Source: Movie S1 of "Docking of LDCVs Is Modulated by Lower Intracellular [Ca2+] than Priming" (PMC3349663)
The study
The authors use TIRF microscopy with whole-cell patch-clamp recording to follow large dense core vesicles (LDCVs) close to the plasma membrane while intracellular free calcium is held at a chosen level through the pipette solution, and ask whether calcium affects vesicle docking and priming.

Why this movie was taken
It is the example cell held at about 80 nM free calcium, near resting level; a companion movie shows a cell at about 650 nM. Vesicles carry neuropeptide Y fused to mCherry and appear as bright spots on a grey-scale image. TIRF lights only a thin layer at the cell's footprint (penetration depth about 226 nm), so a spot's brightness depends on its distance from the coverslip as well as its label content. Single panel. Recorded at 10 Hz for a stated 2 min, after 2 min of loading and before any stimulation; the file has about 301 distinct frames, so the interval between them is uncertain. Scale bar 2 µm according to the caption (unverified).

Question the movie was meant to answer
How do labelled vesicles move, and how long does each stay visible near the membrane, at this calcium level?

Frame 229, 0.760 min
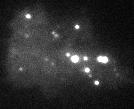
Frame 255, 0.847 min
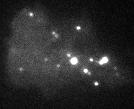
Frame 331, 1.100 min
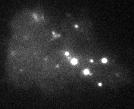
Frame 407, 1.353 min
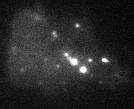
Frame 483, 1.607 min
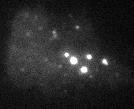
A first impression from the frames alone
A vesicle scored as lost may have stayed at one site, dropping in and out of visibility for over a minute. Seen: after the left arrival fades near 0.76 min, a very faint spot remains visible within a few tenths of a micrometre at 1.03, 1.08 and 1.20 min. It is bright at 1.26 min, faint again at 1.60 min and visible from 1.77 min to the end, always at nearly the same place. The earlier notes treat these as separate short visits and new arrivals. Inference: one loaded vesicle may be held laterally while its depth varies, or one membrane site may be reused. If so, residence time defined by a brightness threshold measures axial flicker rather than attachment, which bears directly on the question the movie was made to answer.

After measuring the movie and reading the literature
A lost vesicle probably lingered just out of view
In one cell, a hormone-carrying vesicle that seemed to leave the cell surface and be replaced by later arrivals was probably a single vesicle wandering for over a minute within about 0.4 micrometres, sinking almost out of the lit layer and coming back.

Whether this is one vesicle or several in turn cannot be proved from this movie: it would need two penetration depths or a marked vesicle. What follows concerns one site in one cell.

Chromaffin cells keep hormone vesicles close to the plasma membrane, and this study counts how long each stays in the thin lit layer. The first reader suspected that a vesicle apparently lost at 46 s never left.

The pixels mostly agree. The vesicle comes in from the left margin, reaches an interior site and fades in about 2 s. Averaging then shows a small localised spot in 9 of 9 dark intervals, 13-31 grey levels high against about 80-100 when bright. None of three windows before arrival has it. No never-bright position among 239 matches its mean or minimum strength. Both later brightenings, near 72 s and 106 s, grow out of the faint spot, and no entering vesicle is seen; a faint margin spot stays at the margin.

Several results are weaker. Less strict comparisons leave the long-gap signals below the null 95th percentile, a quarter of later kept frames fall below a null limit, the dim light is broad, and the spot shifts three pixels through its dimmest moment. Local background and the top-left spot share part of the fades, though neither brightening. I put one vesicle at about 70%.

The original reading also needs correcting. The spot is not fixed: it wanders about 120 nm rms within 0.26 x 0.39 µm. The depth change inferred from brightness is 0.4-0.5 µm, so loose caging in all directions fits as well as a lateral tether. The paper's finding that lateral and axial mobility rise together at 100 nM agrees with this. What holds the vesicle is untested.

For counting, this one object becomes three to eight visits, depending on threshold, when gaps up to about 1.5 s are joined as in the Methods. Same-site returns exceed chance here (7 of 16) and in the 650 nM cell (8 of 18), although crowding inflates both; they are not peculiar to low calcium.

The paper partly contains this: Fig. 5A follows another vesicle in this cell moving 300 nm in depth and back, and brief visitors are said to be dim and probably distant. No opened figure links longer gaps. A later review states that a small axial move makes a granule vanish from TIRF. This is a new example of a known kind; whether it affects the published residence times is untested.

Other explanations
1. Two or more vesicles use one confined place in turn (about 18%). For: same-site returns exceed chance in both movies; the position shift at f347-353; widths to 2.65 px at f413-439 allow two unresolved spots. Against: 0 of 2 returns show an entry; no spot before arrival. A vertical arrival cannot be excluded.

2. Local membrane height change (about 8%). For: high-passed site brightness correlates with the top-left spot (r=0.49) and with local background (r=0.52; ring 0.61), each beyond all circular shifts; two fades are partly shared with the top-left spot (109 to 56; 54 to 29). Background may contain the spot's own halo. One lower-left spot follows the slow trend (r=0.55; 0.11 after high-pass). Against: 0 of 2 onsets are shared (top-left 58 to 56, 15 to 16; background 76.6 to 76.0, 67.8 to 68.0, while the site rises ~5-fold), and three of the four neighbours tested (B, L, M) are uncorrelated after high-pass.

3. Compression ghost, fixed dirt or display effect (about 2%). Against: the spot moves, is absent before arrival, no kept frame repeats.

4. Haze only in the gaps (about 2% overall). Disfavoured by localised signal in all intervals, but f347-355 and f441-461 are weakest.

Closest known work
Nearest: PMC3349663 (source; opened). Same cell, a vesicle making repeated 300 nm depth excursions; gaps under 1.5 s joined. Left as new: signal recovered in ~26-28 s gaps at one site, and a same-site return count.

PMC9478610 (insulin granule review; passages opened): an axial move of half to one granule diameter makes a granule disappear in TIRF; arrivals and departures mainly reflect axial mobility; departures are track ends not linked to another track; cortical actin may prolong residence. Same principle, other cell type; no persisting dim signal in the passages read.

PMC3800816 (cortical actin review; passages opened): granules near the membrane are tethered in the actin mesh and newcomers are caught there. Supports confinement only.

PMC4546685 (lytic granules; passages opened): dwell is continuous presence; immobile spells alternate with movement.

PMC3906151 (chromaffin vesicle motion maps; abstract only). PMC2185529 (Johns 2001): not available.

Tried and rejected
Compression ghost, repeated frames, fixed dirt: rejected. Depth flicker at one fixed point: rejected, the spot wanders 4-6 px. Whole-field focus change: not supported by steady neighbours; local height change kept as a minor rival. Margin spot as source of the first return: rejected, it stays at the margin. Two-spot fits gave no consistent second vesicle, though fits improved somewhat over one fixed-width spot. Absence of returns at 650 nM: not found. Matching a numbered trace in Fig. 2D: not possible.

